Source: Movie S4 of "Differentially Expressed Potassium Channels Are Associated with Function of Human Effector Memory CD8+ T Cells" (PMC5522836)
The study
The authors sort human effector memory CD8+ T cells from the blood of healthy volunteers into subsets with high or low IL-7 receptor alpha (IL-7Rα), and examine the potassium channels Kv1.3 and KCa3.1 and their part in proliferation, cytokine production and motility.

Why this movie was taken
It is one of four representative movies covering the two subsets on two coatings. This one should show IL-7Rα-low cells, apparently freshly sorted without T cell receptor stimulation, on a flat polyurethane acrylate surface coated with ICAM-1 (an adhesion molecule that binds the integrin LFA-1) and the chemokine SDF-1α (CXCL12). The medium contains 1% agarose to limit convection. Single panel, differential interference contrast, 40× objective, 37 °C, no fluorescent marker. Frames are 15 s apart for 10 min (41 frames). The caption mentions a 10 µm scale bar and a clock, but neither is visible in the first and last frames.

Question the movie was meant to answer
How do these cells move and change shape on a surface carrying both ICAM-1 and SDF-1α?

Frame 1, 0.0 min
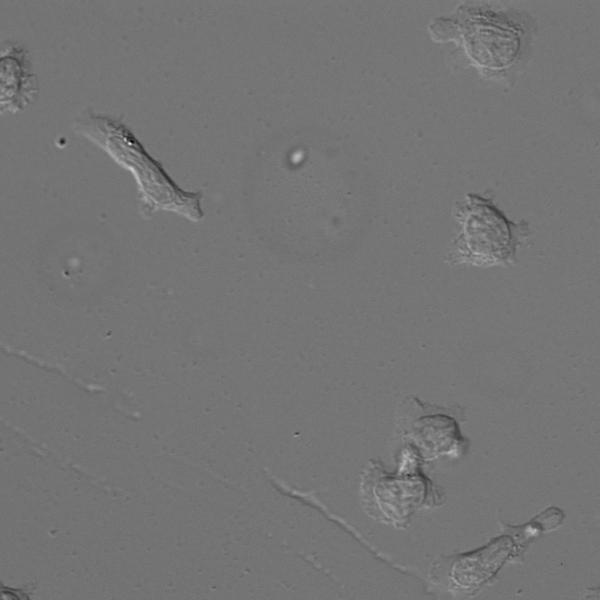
These are human effector memory CD8+ T cells, expected to be the IL-7Rα-low subset, crawling on a surface meant to imitate an inflamed vessel wall. In T cells generally, CXCL12 signals through CXCR4 to activate the integrin LFA-1, which grips ICAM-1. Actin polymerisation then pushes out a thin leading lamellipodium while myosin II contracts the rear into a uropod. Potassium channels such as Kv1.3 and KCa3.1 can influence this by sustaining calcium entry and regulating volume, though nothing here reports their activity. The movie tests whether the two ligands together produce steady crawling or mainly shape change.

The cells have already adhered and responded: most are flattened, with thin ruffled or spiky margins around a thicker body containing the nucleus. Their polarity differs. One cell is stretched into a long column. Another, the necked cell, draws its nucleus-bearing body into a narrow neck that carries a bright granular body and ends in a clear, flat lobe; that lobe could be a front or a uropod, and the granular body could be internal or a particle stuck to the surface. Others spread in several directions with no clear single front. Two neighbours touch through a narrow projection. Long, thin strands on the substrate, roughly parallel to one another and one reaching toward the necked cell, may be membrane tethers or trails left by earlier crawling, but surface scratches remain possible. A single frame cannot show direction or speed.

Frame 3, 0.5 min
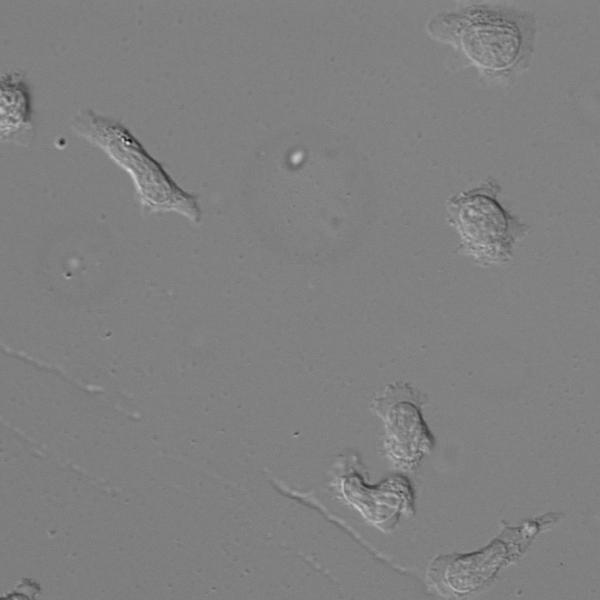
The cells are actively crawling, but at very different rates, so the same ligands are not imposing one common behaviour or direction. In the touching pair the lower cell withdraws its thick projection within about 15 s, fast enough to suggest actomyosin contraction together with loss of adhesion, and the two then draw apart. That cell shifts away and folds into a kidney shape, probably bending its nucleus too. Its neighbour extends a ruffled lamellipodium and moves roughly half a body width in 30 s, as does the cell at the left edge, in another direction.

The necked cell is active at both ends without yet travelling: a thin lamella broadens around its nucleus on the side facing the long strand, while the lobe beyond its neck shrinks to a spiky remnant. Protrusion and withdrawal of this kind do not yet say which end is the front, so the strand could still be its own trail.

The column-shaped cell barely advances, showing that elongation alone does not ensure movement. The upper-right cell flattens its side lobe into a broad lamella while its body stays put, probably protruding without releasing its other adhesions.

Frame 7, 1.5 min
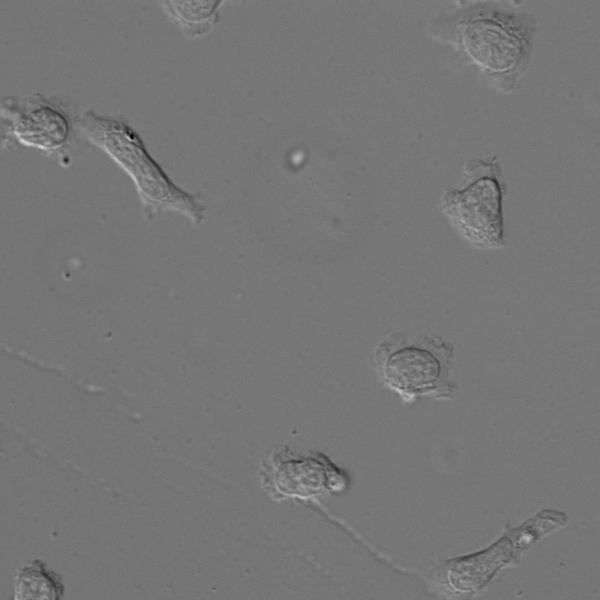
Two cells have repolarised into fast crawlers, showing how quickly this surface lets a T cell turn shape change into travel. The lower cell of the separated pair bends into a crescent, draws in its thin arm and becomes compact. It then spreads a new lamellipodium away from a rounded rear knob, probably a uropod, and travels about a body length. Its partner retracts its tail into a similar knob behind a broad fan and moves off at a comparable pace, probably pulled by actin growth and LFA-1 grip in front while myosin II contracts behind.

The left-edge cell crawls up close to the column-shaped cell, displacing a particle as its margin arrives. The right-hand cell becomes wedge-shaped with a narrow protrusion but hardly travels; the column-shaped and upper-right cells stay anchored.

The necked cell rebuilds its shrunken end into a broad, smooth lobe without the body advancing. Regrowth within a minute is more like a protruding lamella than a contracted uropod, so this end may be the front and the strand could mark where the cell came from.

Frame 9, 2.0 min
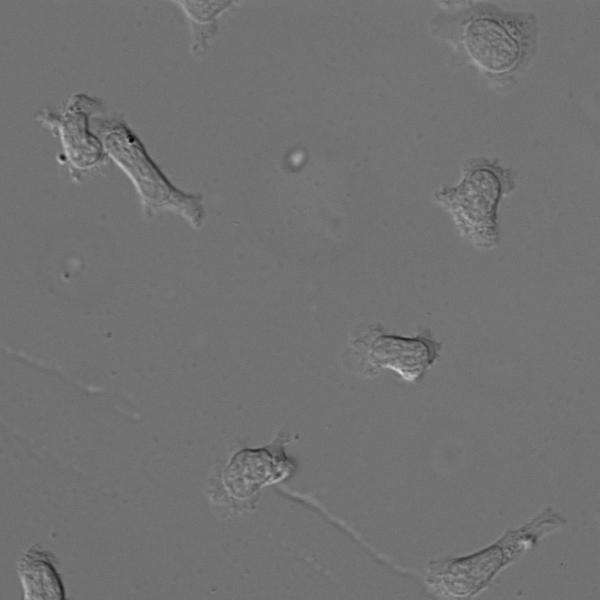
The fast crawlers keep moving but steer by remaking their fronts. The lower cell of the separated pair advances another body length behind a broad lamellipodium, while its rear knob crumples into the cell body, as expected if myosin II is hauling in the uropod. It has crossed the end of the long strand and now uncovers it again, with the strand on the course it held at the start, so the strand looks like something fixed to the surface and not a tether drawn by this cell. Its former partner turns, spreading a new lamella to one side as its nucleus elongates that way.

The left-edge cell meets the column-shaped cell, folds and slides its body alongside, keeping a second protrusion at the opposite end. The particle it displaced now moves with its margin, so it has probably stuck to the cell. The column's adjacent margin withdraws, perhaps in response to contact.

The right-hand cell spreads side lobes around its nucleus but keeps its tapered end anchored. The necked cell's lobe narrows to a ruffled fork without travel, so it keeps protruding and withdrawing at that end and its direction stays open.

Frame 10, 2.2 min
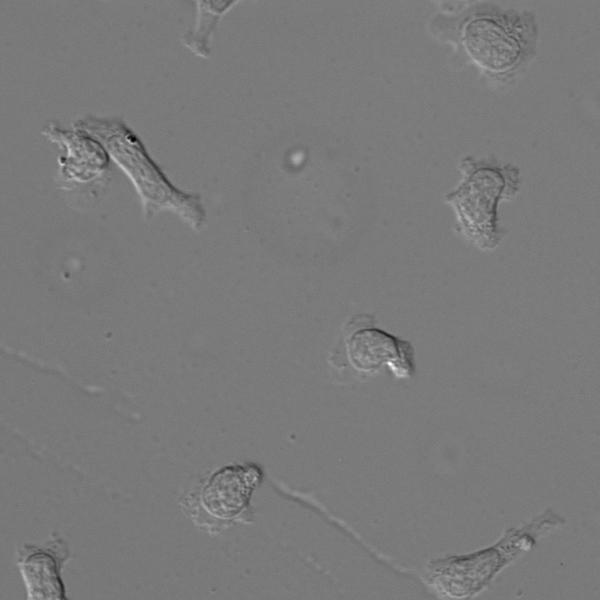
The two fast crawlers are bringing up their rears, the phase that turns a spread front into net movement. The lower cell of the separated pair pulls in its spiky rear projection within 15 s, letting go of a surface particle that the tip had been touching. Its body rounds and advances behind a broad lamellipodium, with only a small knob trailing. Myosin II contraction with LFA-1 release is the probable driver. The strand keeps its bends and position as the cell leaves, so it is not a taut tether; a substrate-attached trail fits better, though a scratch is still possible.

Its former partner moves its nucleus-bearing body into the front and pinches off a sharply necked rear, probably the uropod.

The left-edge cell withdraws its upper protrusion and rounds against the column-shaped cell, whose margin now extends along or over it, so the earlier withdrawal was not lasting contact repulsion. The right-hand cell bends around its still-anchored tapered end; the necked and upper-right cells stay put.

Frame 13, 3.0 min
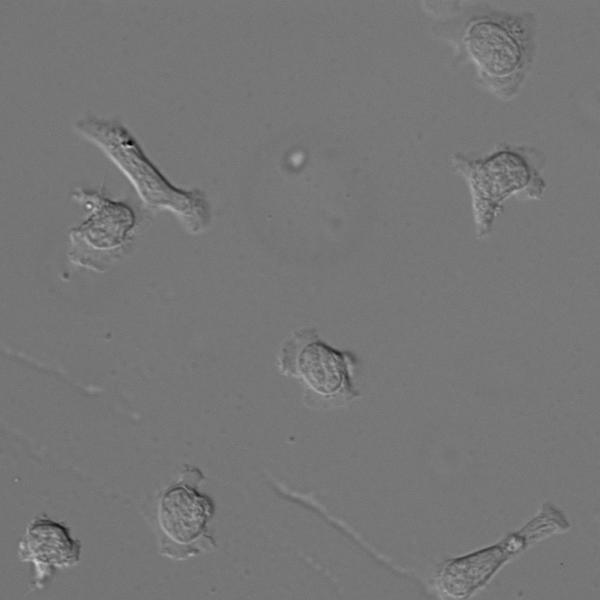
The fast crawlers keep travelling by repeatedly choosing new fronts, so motility here is persistent while direction is not. The former partner advances about one nuclear length. It draws its pinched rear down to short points, probably by myosin II contraction, while its broadest lamella shifts from one flank to another. The lower cell of the separated pair absorbs its rear knob, then protrudes at opposite ends with its nucleus elongated between them, as if two fronts now compete. It leaves no visible strand in its wake and the old strand stays put, so that strand is probably not this cell's trail.

The left-edge cell slides off the column-shaped cell and spreads a lamella away from it, so their contact was brief. The column narrows without travelling. A cell at the lower edge crawls inward, dragging a narrow tail.

The right-hand cell's nucleus moves toward its side lobe as the tapered end thins into a probable tail, suggesting repolarisation. The upper-right cell protrudes a pointed lamella, still anchored; the necked cell's terminal lobe fans out again, without net movement.

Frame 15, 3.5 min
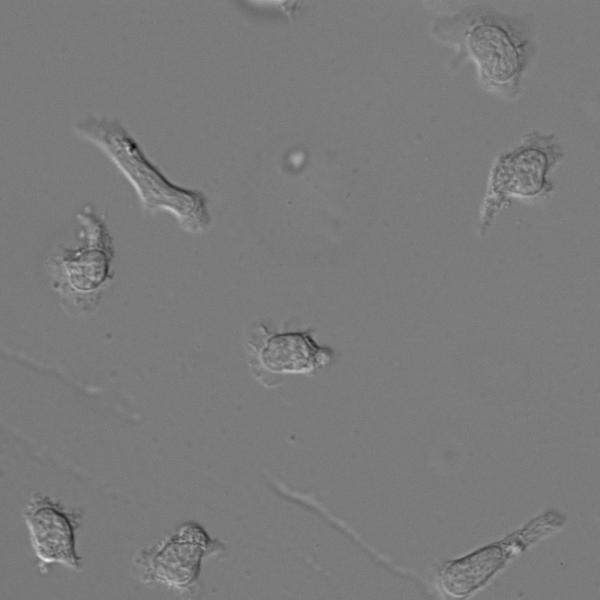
The crawling cells are settling competitions between fronts. The lower cell of the separated pair resolves its two-ended state by withdrawing one protrusion and rounding within 15 s. It then travels about a nuclear length toward the surviving end, leaving a rounded bulge, probably its new uropod, behind the nucleus. Its former partner realigns: the nucleus swings toward the leading lamella as a knob re-forms opposite, consistent with myosin II contraction concentrating at the rear.

The left-edge cell pulls further from the column-shaped cell, folding its nucleus-bearing body before advancing behind a fresh lamella and trailing a long arm.

The right-hand cell now supports the repolarisation reading. It absorbs its side projection, spreads a ruffled front and shifts its nucleus away from the tapered end, whose tip stays anchored and is therefore probably a tail not yet released. The lower-edge cell shortens its tail and elongates.

The necked cell's lobe narrows yet again and the column barely changes; neither travels. The upper-right cell extends a smooth side lamella without leaving its place.

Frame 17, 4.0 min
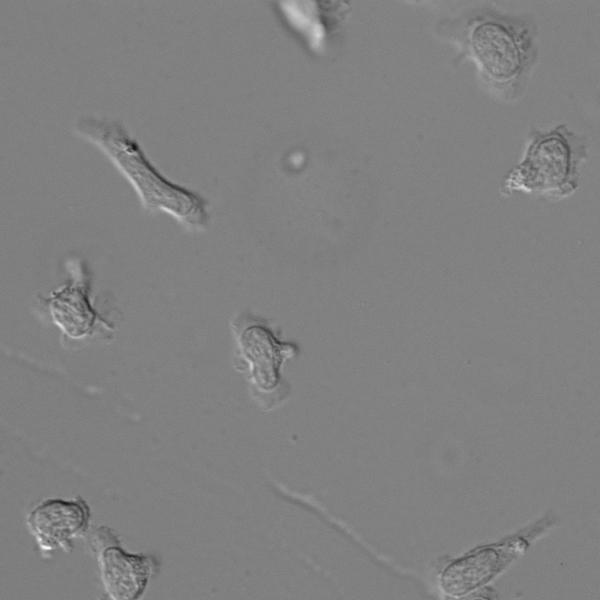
The crawling cells are now releasing and lifting their rears. The right-hand cell settles its polarity: its tapered end stays planted until 3.8 min, then within 15 s collapses into a granular knob as the nucleus advances behind its ruffled front. That confirms a tail, and the sudden recoil suggests myosin II tension overcoming LFA-1 adhesion. The left-edge cell travels about a nuclear length, shortening its arm to a blurred stub, probably a uropod raised out of focus above the surface. A blurred body with a ruffled margin entering at the top may be similarly lifted.

The former partner swings its nucleus nearly perpendicular to its rear knob and spreads lamellae at both nuclear ends, so two fronts compete again while the uropod persists. The lower cell crawls beside the lower-edge cell, absorbing most of its bulge and extending a lamella toward it; that neighbour rounds, with contact uncertain.

The necked cell's lobe thins to a taper without clear travel. The column-shaped and upper-right cells stay anchored.

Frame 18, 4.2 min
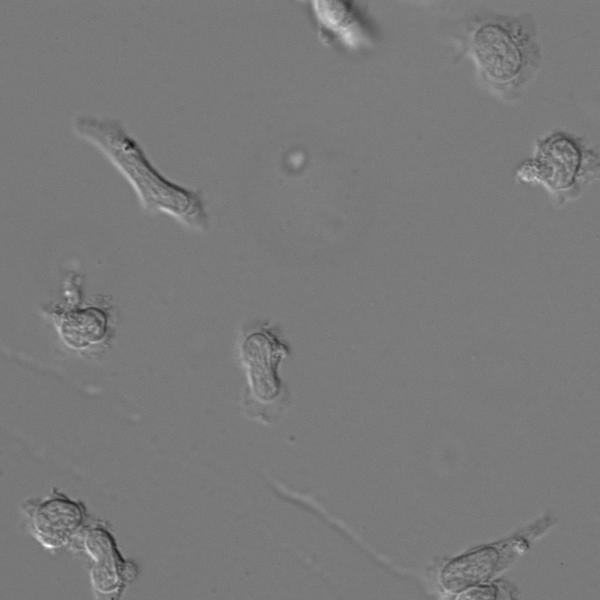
The crawling cells now move their nuclei to follow their chosen fronts. The former partner begins to settle its competition: its upper lamella shrinks and the opposite one lengthens, the nucleus stretches and narrows at its waist toward it, and the uropod knob is drawn back to a ruffled stub. The left-edge cell absorbs its spiky side projection and shifts its nucleus that way. The nucleus becomes bilobed, probably folded by cortical contraction, while the granular arm trails and comes into sharper focus.

The right-hand cell's knob leaves its old anchor point and rounds up behind a narrow neck as a lamella fans out opposite, so the recoil now yields travel. The lower cell elongates toward its rounded neighbour, their margins apparently meeting, and its bulge re-forms as a knob at its flank.

Another cell emerges from the lower edge against the necked cell, which stays put. The blurred top cell shifts quickly, by crawling or by drifting while loosely attached. The column-shaped and upper-right cells remain anchored.

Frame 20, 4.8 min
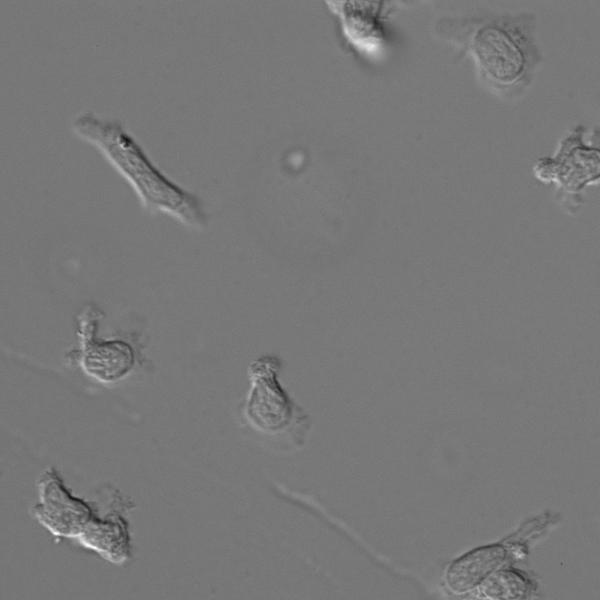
The crawlers are turning their chosen polarity into travel, with the nucleus drawn in behind the winning front. The former partner ends its competition: its nucleus first straightens toward the lower lamella, then slides fully into that end by 4.8 min. A granular uropod is left behind a narrow neck, in line with travel, consistent with myosin II squeezing the rear forward.

The left-edge cell advances about a nuclear length. Its bilobed nucleus rounds within 15 s, so that fold was elastic and transient. Its arm blurs, then sharpens as it follows, supporting a raised, mobile uropod. The right-hand cell drags its released knob along while its front becomes angular and leaves view.

The lower cell swings broadly against its neighbour, loses its distinct knob and spreads a thin lamella alongside; the neighbour elongates. Both stay in contact.

The cell from the lower edge pushes further along the necked cell, which shifts only slightly. The blurred top cell shows a spiky margin as it moves, favouring crawling over drift. The column-shaped and upper-right cells remain anchored, though the latter widens its side lamella.

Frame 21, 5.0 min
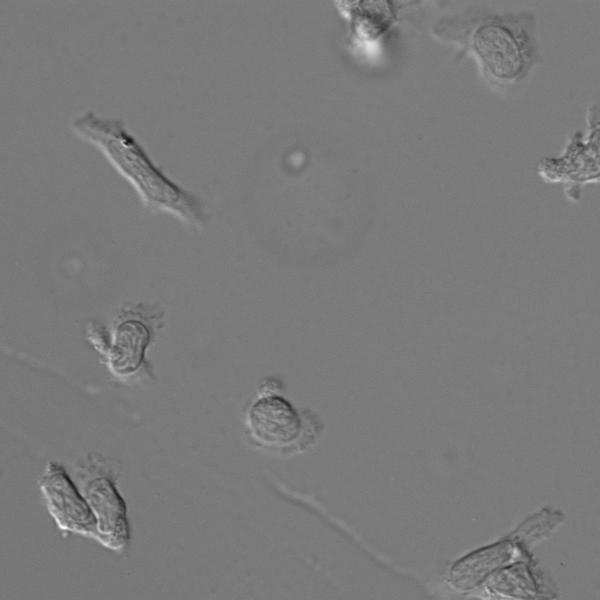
The crawlers bring nucleus and rear up to their protrusions, and one turns sharply. The former partner completes its squeeze: its pear-shaped nucleus rounds up within 15 s, while its uropod shrinks to a small knob and follows forward. This fits rear myosin II contraction, with the nucleus recoiling elastically once through the neck. Its lamella now spreads more to one flank, so another turn may follow.

The left-edge cell puts a ruffled lamella on a new side; its nucleus swings upright, indents and shifts toward it. The arm shortens and folds to the flank, strengthening the reading of a detached, raised uropod.

The lower cell's nucleus advances into the thin lamella seen at 4.8 min, leaving the two touching cells lying parallel, still joined at the rear. Contact therefore does not block travel.

The intruder wedges further along the necked cell until its margin meets the bright granular body on that cell's neck, which is drawn out between the two. The necked cell's lobe fans again, with only a slight shift of its body. The right-hand cell is leaving view; the column-shaped and upper-right cells remain anchored.

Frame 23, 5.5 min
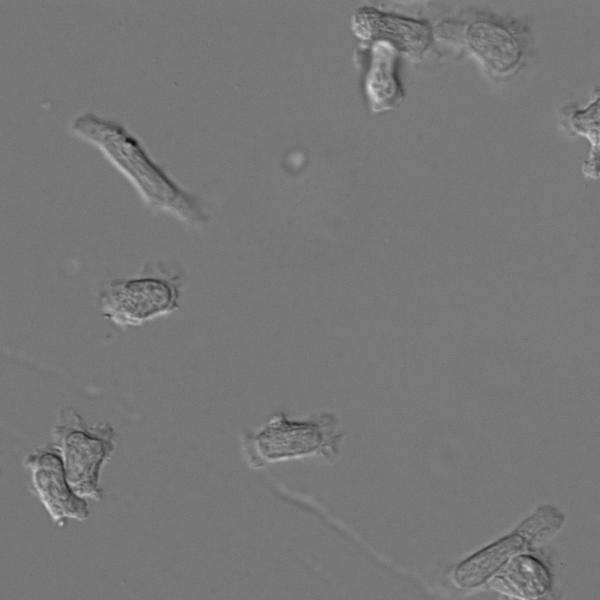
The crawlers keep alternating between unifying around one front and splitting between two. The left-edge cell unifies: its indented nucleus rounds within 15 s, the body advances about a nuclear length toward the new ruffled lamella, and the side arm is drawn in completely. The arm was therefore still cell body, probably a uropod hauled in by myosin II.

The former partner splits again. Its round nucleus stretches into a bar between opposing lamellae while the uropod stub stays on its flank, repeating its state at 4.0 min. The predicted turn is unresolved and net travel is small.

The two touching cells advance side by side and their rears separate, although their flanks still meet.

The blurred top body resolves into an elongated cell with a granular knob and a second body, probably another cell resting higher, so treating it as one cell was likely wrong. The elongated cell reaches the upper-right cell's lamella.

The intruder takes the bright granular body from its neighbour: the body leaves the necked cell's neck and now lies over the intruder's rounding nucleus, so it is probably a particle stuck to cell surfaces. The necked cell, its neck now bare, creeps slightly away from the strand; the column stays put.

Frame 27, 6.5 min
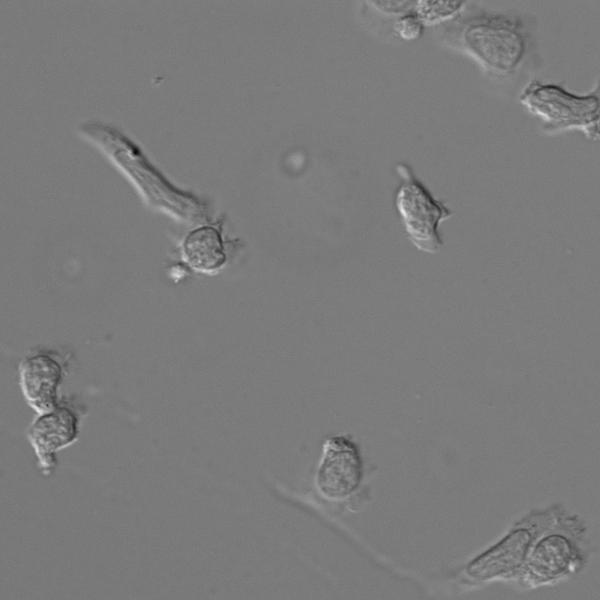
The crawlers are committing to single fronts and hauling their rears after them, the most efficient travel so far. The left-edge cell squeezes its nucleus forward, leaves a granular rear, then reduces that to a small out-of-focus knob within about 30 s, probably a uropod lifted by myosin II. It advances more than a body length, until its lamella meets the column-shaped cell's end.

The former partner retracts one of its competing fronts into a knob, rounds its nucleus, then turns toward a lamella beside the old strand. The two touching cells shift from side by side to single file, the follower's front against the leader's rear.

The second upper body peels away and crawls fastest, about two body lengths, trailing a thin uropod, confirming it as a separate cell. Its former neighbour withdraws upward, knob trailing. The right-hand cell reverses back into view.

The intruder advances beside the necked cell, and the two share a broad ruffled lamella whose ownership is unclear. The captured granular body slides across the intruder's nucleus to its far flank, as expected if the cell surface carries it. The necked cell's nucleus becomes wedge-shaped and creeps on, its end nearest the strand narrowing to a taper. The column-shaped and upper-right cells stay anchored.

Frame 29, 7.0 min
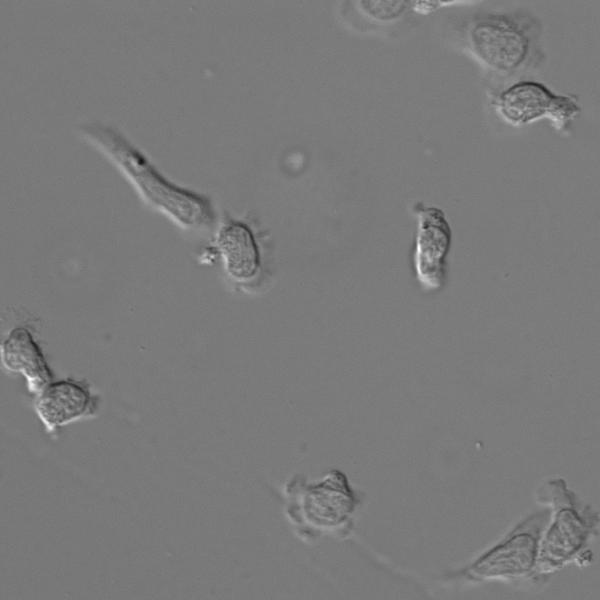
The crawlers are redirecting their fronts around neighbours. The left-edge cell meets the column-shaped cell, and within 15 s its nucleus cleaves into two lobes as lamellae open on either side. By 7.0 min the nucleus is a smooth oval, and the cell has moved most of a nuclear length away, its small uropod knob following. The cleft was probably transient cortical squeezing between competing fronts. During the contact the column's dark granule and nucleus shift toward the touched end while its far tip stays put, perhaps a response to the neighbour or the start of polarisation.

The right-hand cell completes its reversal, its nucleus leading and a granular rear trailing behind a neck. The single-file leader pulls into an elongated shape, its rear still touching the follower, which shortens its tail and spreads sideways.

The former partner crawls over the strand and ruffles on several sides; the strand keeps its course, fitting a surface-attached feature. The fast upper cell draws in its tail and slows. The intruder narrows the shared lamella into a lobe ahead of its own nucleus, so much of that lamella was probably its own. The captured granular body now projects from its opposite side, so rearward transport of the cell surface may have carried it there.

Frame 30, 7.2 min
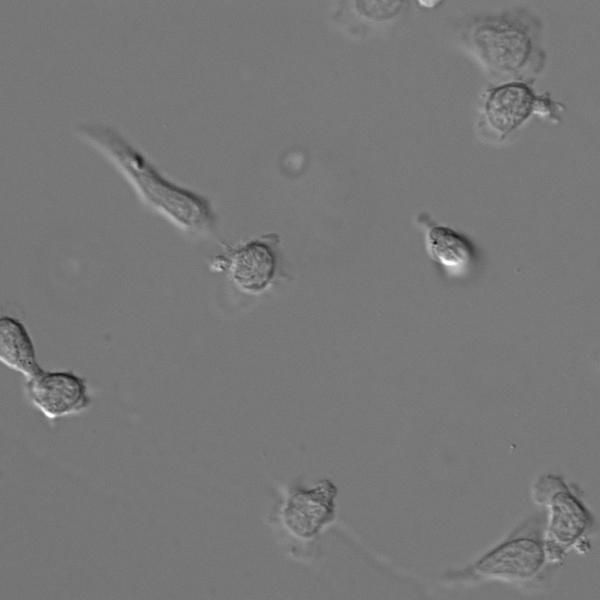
The fast upper cell stops crawling and contracts. Within 15 s its elongated body shortens to a compact oval, and the end opposite its small stalked knob blurs and gains steep contrast, so it has probably lifted off the surface. Cortical myosin II contraction outpacing LFA-1 adhesion would explain this, making its fast run look weakly attached.

The right-hand cell does the reverse: it flattens around a rounded nucleus, spreads a thin lamella ahead and squeezes its rear into a necked granular uropod. The left-edge cell frees itself from the column-shaped cell, its uropod following, while the single-file leader moves off the field, its rear pulled into a thin neck still touching the follower, which advances too.

The former partner moves about half a nuclear length along the strand, still covering its upper end, as some side ruffles give way to a broader lamella beyond; the strand holds its course. The intruder's nucleus moves toward its lobe, strengthening the case that the lobe is its own. The column keeps its shifted nucleus and granule but does not travel, so its suggested polarisation gains no support.

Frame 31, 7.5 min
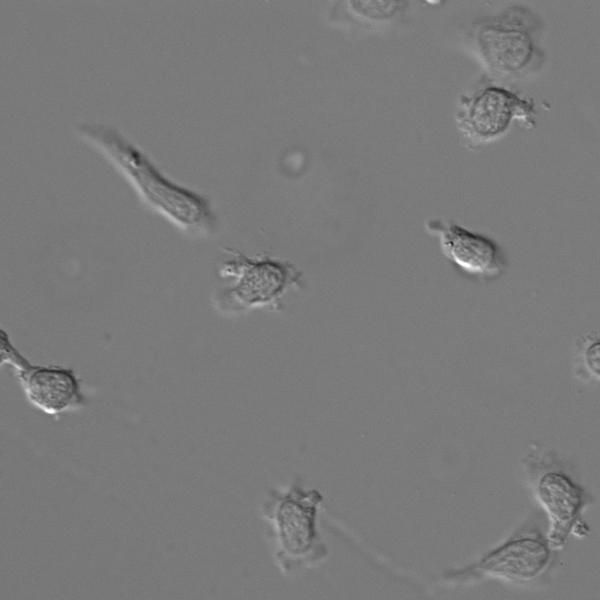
The fast upper cell re-engages the surface, so its lift was brief rather than the start of detachment. Within 15 s its blurred end comes back into focus with a low margin around it, and its body lengthens and advances about half a nuclear length away from the stalked knob. The knob follows, which fits a uropod. Renewed LFA-1 grip at the front probably explains the recovery.

The intruder commits fully: its nucleus moves up into the lobe, which fans into a thin lamella, while its rear narrows to a tail beside the necked cell, with the captured granular body hanging next to it. This makes the lobe its own. The right-hand cell also advances behind a ruffled front, shortening its uropod and leaving a particle behind.

The necked cell shows its own slow polarity: its nucleus has crept about three quarters of a nuclear length away from the strand since 4.2 min, and its rear, still held near the strand, is drawn into a thin tail. The strand therefore lies behind it. The left-edge cell turns spiky on several sides as its nucleus shifts, so its polarity loosens. The former partner stretches its nucleus in line with a new lamella. The single-file leader leaves view, its tail still joined to the follower. Another cell enters at the right edge; the column-shaped and upper-right cells stay anchored.

